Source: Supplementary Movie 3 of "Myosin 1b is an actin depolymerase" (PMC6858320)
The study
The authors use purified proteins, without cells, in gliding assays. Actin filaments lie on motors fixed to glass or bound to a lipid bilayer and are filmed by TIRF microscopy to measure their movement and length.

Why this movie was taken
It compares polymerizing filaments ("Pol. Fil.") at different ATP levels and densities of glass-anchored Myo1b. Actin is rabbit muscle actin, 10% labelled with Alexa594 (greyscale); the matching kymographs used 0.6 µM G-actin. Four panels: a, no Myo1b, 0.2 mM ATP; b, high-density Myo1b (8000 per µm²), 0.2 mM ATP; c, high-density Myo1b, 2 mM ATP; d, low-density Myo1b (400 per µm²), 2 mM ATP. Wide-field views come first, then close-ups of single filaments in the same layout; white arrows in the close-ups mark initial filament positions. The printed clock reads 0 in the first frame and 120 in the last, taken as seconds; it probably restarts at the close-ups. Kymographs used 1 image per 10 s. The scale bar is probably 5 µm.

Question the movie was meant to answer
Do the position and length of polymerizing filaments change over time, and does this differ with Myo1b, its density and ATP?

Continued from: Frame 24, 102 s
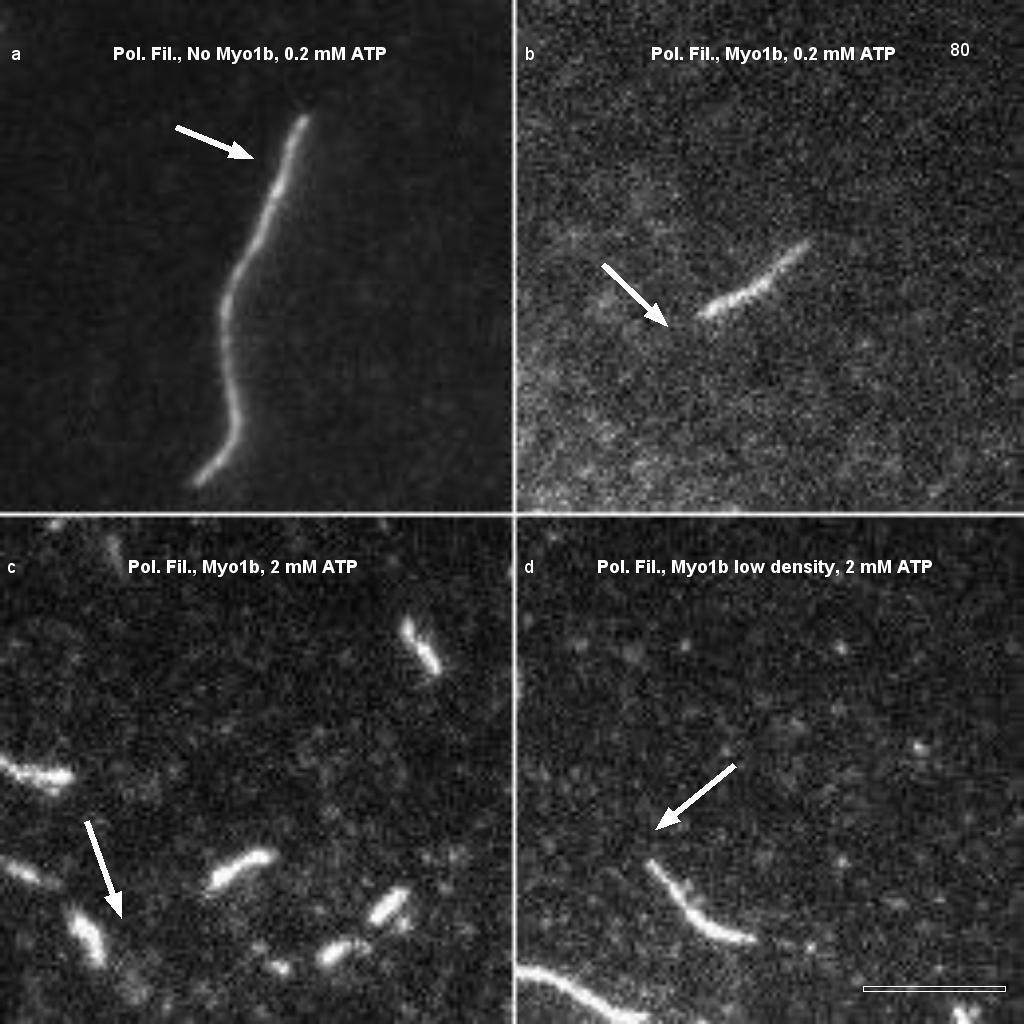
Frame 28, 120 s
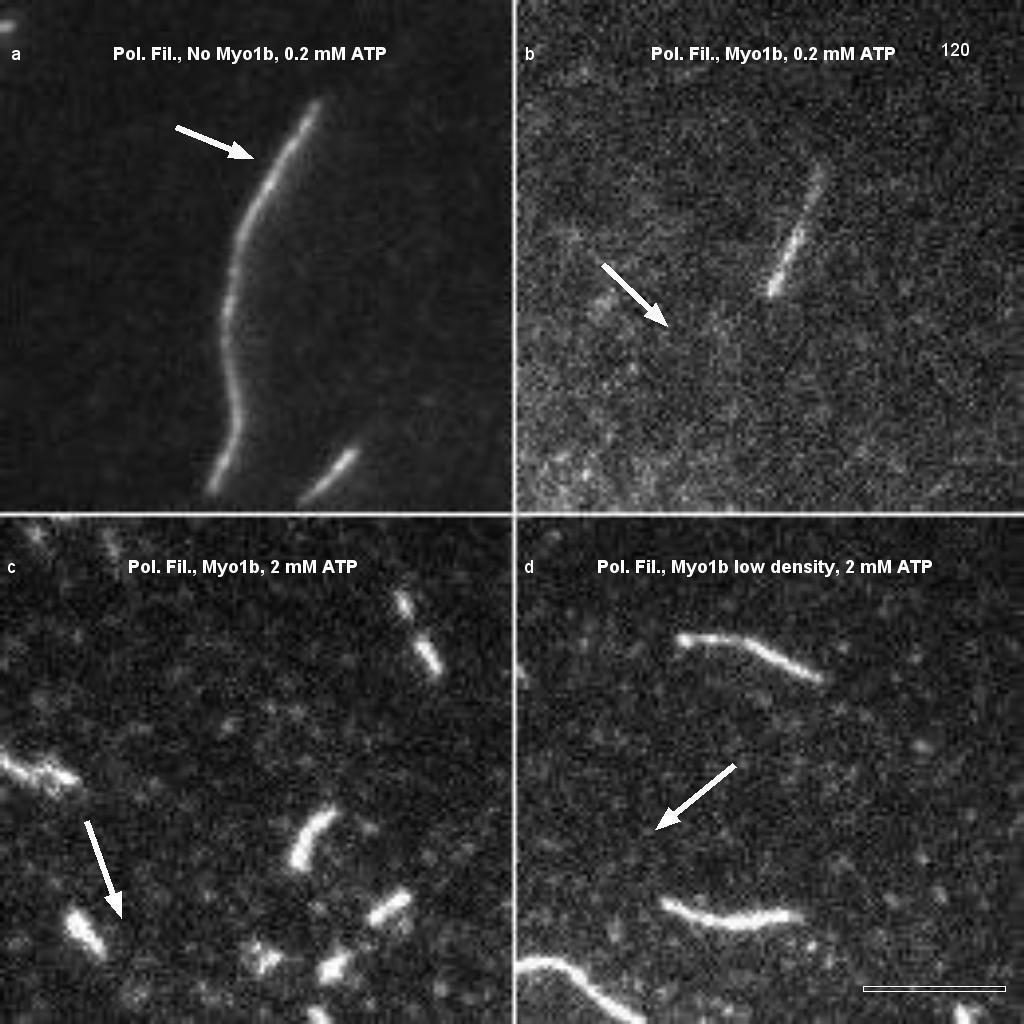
Myo1b on dense surfaces at 2 mM ATP keeps sliding its marked filament, another 3 µm or so (about 75 nm/s, fastest at the end), yet both ends advance together. Length ends near 2.5 µm, so 120 s added only about 0.3 µm. Without Myo1b the growing end adds roughly another 0.5 µm, about 1.75 µm in all, close to the predicted 1.8.

A neighbour on dense motors at 2 mM ATP bends sharply at 100 s, then separates into two pieces that turn independently. The pieces together are as bright as the filament before, so no new filament landed. It had flexed at the same weak point since the start, so either motor-driven bending snapped it there or it was two filaments touching end to end. Breakage could help keep that field short, but the marked filament stays whole, so it does not explain its missing growth.

On dense motors at 0.2 mM ATP the filament glides about 2.5 µm and ends roughly 1 µm longer overall (about 10 nm/s). On sparse motors, it pivots, then advances after 100 s, also ending about 1 µm longer (about 8 nm/s), while another filament lands by 90 s. These single examples suggest Myo1b slows elongation most when motors are dense and ATP is high; whether through addition or loss remains unresolved.

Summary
In this purified system, actin grows from monomers while fixed Myo1b heads pull on it. Myo1b walks toward barbed ends, so filaments should glide pointed end first, with the growing barbed end trailing; polarity itself is not labelled. In the wide fields (printed clock 0–120 s), motor-free filaments mostly pivot or drift and several lengthen. Dense Myo1b at 0.2 mM ATP slides filaments and bends some into hooks, while at 2 mM the filaments stay short and keep rearranging. Sparse Myo1b moves filaments intermittently from the first 40 s on.

The close-ups (clock 0–120 s again) separate transport from growth, taking the bar as 5 µm; the motor-free one enlarges a filament already seen in the wide field. That filament adds about 1.75 µm (14.6 nm/s), near the 15 nm/s expected, all at one end. Over dense Myo1b, the marked filament glides at about 40–60 nm/s and gains about 1 µm (10 nm/s) at 0.2 mM ATP; at 2 mM it glides at about 45–75 nm/s and gains about 0.3 µm (2 nm/s). The sparse-motor filament gains about 1 µm (8 nm/s).

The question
Both position and length change, and both differ with Myo1b. Dense Myo1b moves filaments and reduces net elongation, most strongly at 2 mM ATP; lower density restores roughly half of the free growth rate. The movie answers this partly. Transport is clear in the wide fields and the close-ups, and the contrast between no Myo1b and dense Myo1b at 2 mM ATP is convincing for the filaments shown; a glider and a stationary filament in that wide field also kept their length. The intermediate gains exceed measuring error, since stabilized filaments in a companion movie hold their measured length to about 0.1 µm, but each comes from one chosen filament, and there is no motor-free control at 2 mM ATP. Slower addition and faster loss at the trailing end cannot be told apart here; later work from the authors describes filaments depolymerizing as they slide on Myo1b (PMC7522023).

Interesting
1. A neighbour on dense Myo1b at 2 mM ATP bends at 100 s on the close-up clock and then separates into two pieces; a similar separation occurs at 0.2 mM ATP in the first 20 s of the wide field. Motors may buckle and snap actin, but each could be two filaments that touched. I am fairly confident of the separations, much less of breakage: no severing was detected on stabilized linear filaments (PMC7522023), and the authors report no breaking in a companion movie. Test: film faster with two-colour filaments, so that one broken filament can be told from two touching ones.

2. Tenfold more ATP raises gliding speed only modestly for these marked filaments, yet growth falls about fivefold. In the companion movie the marked stabilized filaments differ more, about 17 versus 70 nm/s, so the small difference here may be chance. Otherwise elongation may depend on more than speed, such as how long heads hold the end. Confidence is low. Test: titrate ATP, with motor-free controls, measuring speed and elongation on many filaments.

3. Sparse Myo1b moves actin in stops and jumps, including over 1 µm in 10 s, faster than the gliding seen on dense motors. Few heads may engage at once, and weakly held filaments may slip by diffusion. The jumps are clear; their cause is uncertain. Test: track polarity-marked filaments at shorter intervals with and without ATP; directed jumps toward the pointed end would favour motors.

